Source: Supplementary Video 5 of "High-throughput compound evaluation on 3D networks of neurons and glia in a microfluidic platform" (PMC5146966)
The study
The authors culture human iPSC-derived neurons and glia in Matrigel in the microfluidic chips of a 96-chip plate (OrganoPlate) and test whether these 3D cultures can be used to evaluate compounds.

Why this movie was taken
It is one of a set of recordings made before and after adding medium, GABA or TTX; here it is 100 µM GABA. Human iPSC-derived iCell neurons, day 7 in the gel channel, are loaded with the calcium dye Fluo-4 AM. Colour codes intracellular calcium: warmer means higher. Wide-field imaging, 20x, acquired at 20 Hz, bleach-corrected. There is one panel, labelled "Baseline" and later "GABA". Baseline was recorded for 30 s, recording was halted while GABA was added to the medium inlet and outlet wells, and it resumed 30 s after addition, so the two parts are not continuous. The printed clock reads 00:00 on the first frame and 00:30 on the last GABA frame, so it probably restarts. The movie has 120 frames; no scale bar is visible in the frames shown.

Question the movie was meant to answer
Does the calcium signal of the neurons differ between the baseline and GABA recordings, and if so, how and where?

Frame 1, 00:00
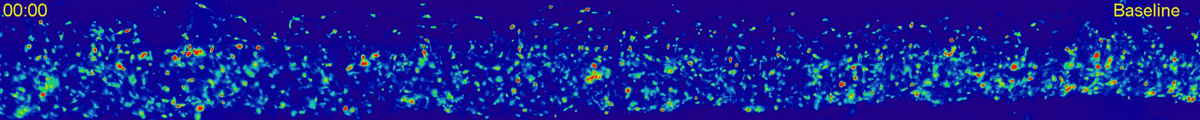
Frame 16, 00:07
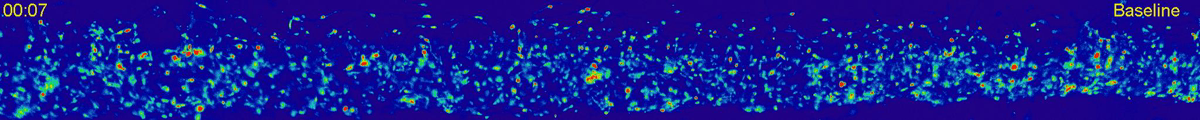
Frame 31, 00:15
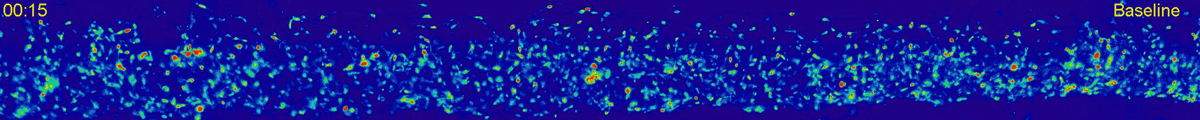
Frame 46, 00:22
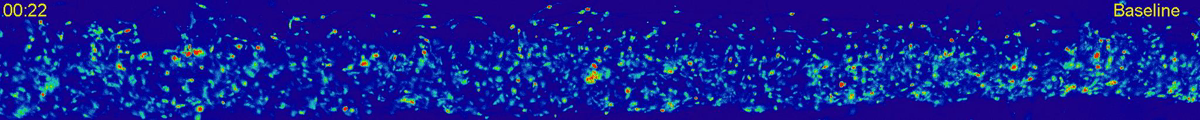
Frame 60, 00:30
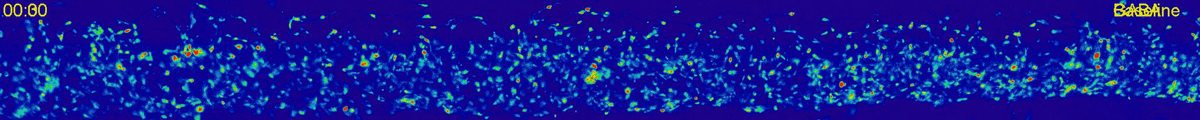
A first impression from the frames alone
A slow calcium oscillator that appears to keep its rhythm through GABA. Seen: this soma is high at 00:00, low by about 00:06, high at 00:11-00:15, low at 00:18-00:22 and high at 00:24-00:29. In GABA, at lower amplitude, it is raised at 00:00-00:02, low around 00:06-00:08, raised at 00:11, still partly raised near 00:15-00:16, low at 00:19-00:21 and raised again at 00:23, with a weaker hint at 00:27. Cells touching it do not follow. Peaks are roughly 10-14 s apart in both recordings. The notes follow its baseline rises but not its continuation in GABA. Established: 100 µM GABA should open GABA-A channels where they are present. Inference: the rhythm may be intrinsic (slow pacemaker bursting or store-driven calcium cycling) and insensitive to chloride conductance, with GABA or focus changing only its apparent height. A non-neuronal or progenitor-like cell is another possibility.

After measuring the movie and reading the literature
One neuron still flickers under GABA; rhythm unproven
One nerve cell in this 3D culture still raises and lowers its calcium after GABA is added (three events in 30 seconds, in one cell of one chip), but the events become shorter and unevenly spaced, so a preserved rhythm is not shown.

Does one nerve cell on the rim of a cluster, near the left end of the channel, keep a slow calcium rhythm when GABA quietens the culture? Its events are real; the rhythm is not shown.

The tests that count against the rhythm come first. Regions with a 10-14 s autocorrelation peak both before and after GABA number 2 of 410, where chance expects 1.6. In GABA this cell's gaps are 12 s and 3 s, and its events shrink from 6.5 s wide at baseline to 4.3, 1.5 and 1.4 s. The GABA autocorrelation is marginal (p=0.04-0.09) before allowing for the choice of one cell among 410. Baseline is more regular (p≤0.004; spectral test 0.011), yet holds just one complete peak between two partial ones. The full-rate trace the first reader asked for is not in the file.

What is seen is this. Before GABA the cell starts high, dips at 5.6 s, rises to a plateau near 14 s, dips at 22 s and rises again. After GABA it dips near 6 s, rises at 10.5 s, dips at 20 s, and shows two brief events at 22.5 and 25.5 s. All come from the same spot within 0.4 pixel, with no focus pulse or drift to explain them. Touching cells do not copy them, although two other places on the rim correlate moderately in GABA (0.46 and 0.54).

The lower height says little: bright pixels dim to half across the gap here and to two thirds in plain medium. At least two events in the second half were detected in 6 of 325 baseline-active regions after GABA, 46 of 181 after medium and 2 of 248 after TTX. Dimming lowers detection, so these counts overstate silencing, most of all for TTX.

The controls disagree on whether cells normally keep an interval: in medium they tend to (r=0.41, 25 cells), in the two-minute drug-free movie they do not (r=-0.02, 17 cells). There, 48 of 157 cells have a typical interval near 10-14 s, so that spacing is ordinary. The paper's own GABA example has waves about 11 s apart at baseline and small fluctuations afterwards.

I read this as one partly silenced cell with irregular residual events. Why it escaped is untested: delivery, weak inhibition, stores and cell type all remain open. The nearest other result, complete block of synchronous 3D activity by muscimol, is read from whole wells and would miss such a cell. Several minutes in GABA with a delivery tracer, store depletion and staining would decide.

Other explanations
1. A preserved cell-intrinsic rhythm: about 10%. For: similar lags, baseline regularity, events not copied by touching cells; in the medium control intervals before and after correlate within cells (r=0.41, p=0.011, 25 cells), so cells can keep an interval. Against: chance-level co-occurrence, unequal GABA gaps, and in Video 3 intervals in two 30 s windows do not correlate (r=-0.02, 17 cells).
2. Artefact of focus, drift, an overlapping cell or colour scale: about 5% for the events. Against: a check. Height is probably affected by scaling. Colour conversion gives apparent spikes elsewhere (1102,40).
3. Something not separable here: about 10%.
Mechanisms, all untested and compatible with the best explanation: incomplete delivery of GABA (pipetted into wells, recorded 30 s later) or weak inhibition; store-driven cycling; a non-neuronal or immature cell (against: iCell cultures are reported without glia); excitatory GABA (against: events precede GABA).

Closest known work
PMC5146966 (opened) is nearest: same data, reports inhibition and plots one inhibited cell with slow baseline waves and residual fluctuations. Left as new: only that one further soma (1 of 410 regions) has clearer residual events.
PMC7581002 (opened): 3D human iPSC neurospheroids; muscimol and TTX completely block the synchronous well-level oscillation. Differs: whole wells, so single asynchronous survivors are not visible.
PMC8395001 (opened): iCell neurons spike most at one week, TTX-sensitive, GABA-A responses from day 2; no single-cell calcium rhythm in the passages read.
PMC4379917 (opened): human stem-cell midbrain neurons with spontaneous transients at 3.3-5 per min (one per 12-18 s) and chloride responses to GABA that reverse with age; no rhythm tested in GABA in the passages read.
PMC5671755 (opened): store- and influx-dependent spontaneous transients in differentiating human midbrain stem cells.
PMC3893197 (opened): TTX-resistant slow oscillations in mouse striatal neurons and astrocytes, median neuronal duration 18 s.
PMC12745381 (opened): iPSC-neuron calcium assay; my search words gave no match.
PMC6927941 (search result only): store-operated channels in slow striatal oscillations.

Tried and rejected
Overlapping cell, drift or focus pulse: rejected by centroids and registration. Soma being the Figure 5c cell: rejected by trough times. A population of GABA-resistant oscillators: co-occurrence at chance. Regular 10-14 s oscillators in drug-free Video 3: 5 of 157. Within-cell interval comparison in GABA: could not be run, only 1 region has at least two peaks in both halves. Full 20 Hz trace: not available, the file holds about 2 frames per second. dF/F: not attempted, colour-coded display with unknown offset. TTX comparison is weak: bright pixels fall to 0.03 across the gap, with a 2.8 px shift that was not corrected. Pre/post pixel matching also ignored global shifts of 0.7 px in this movie and in medium.

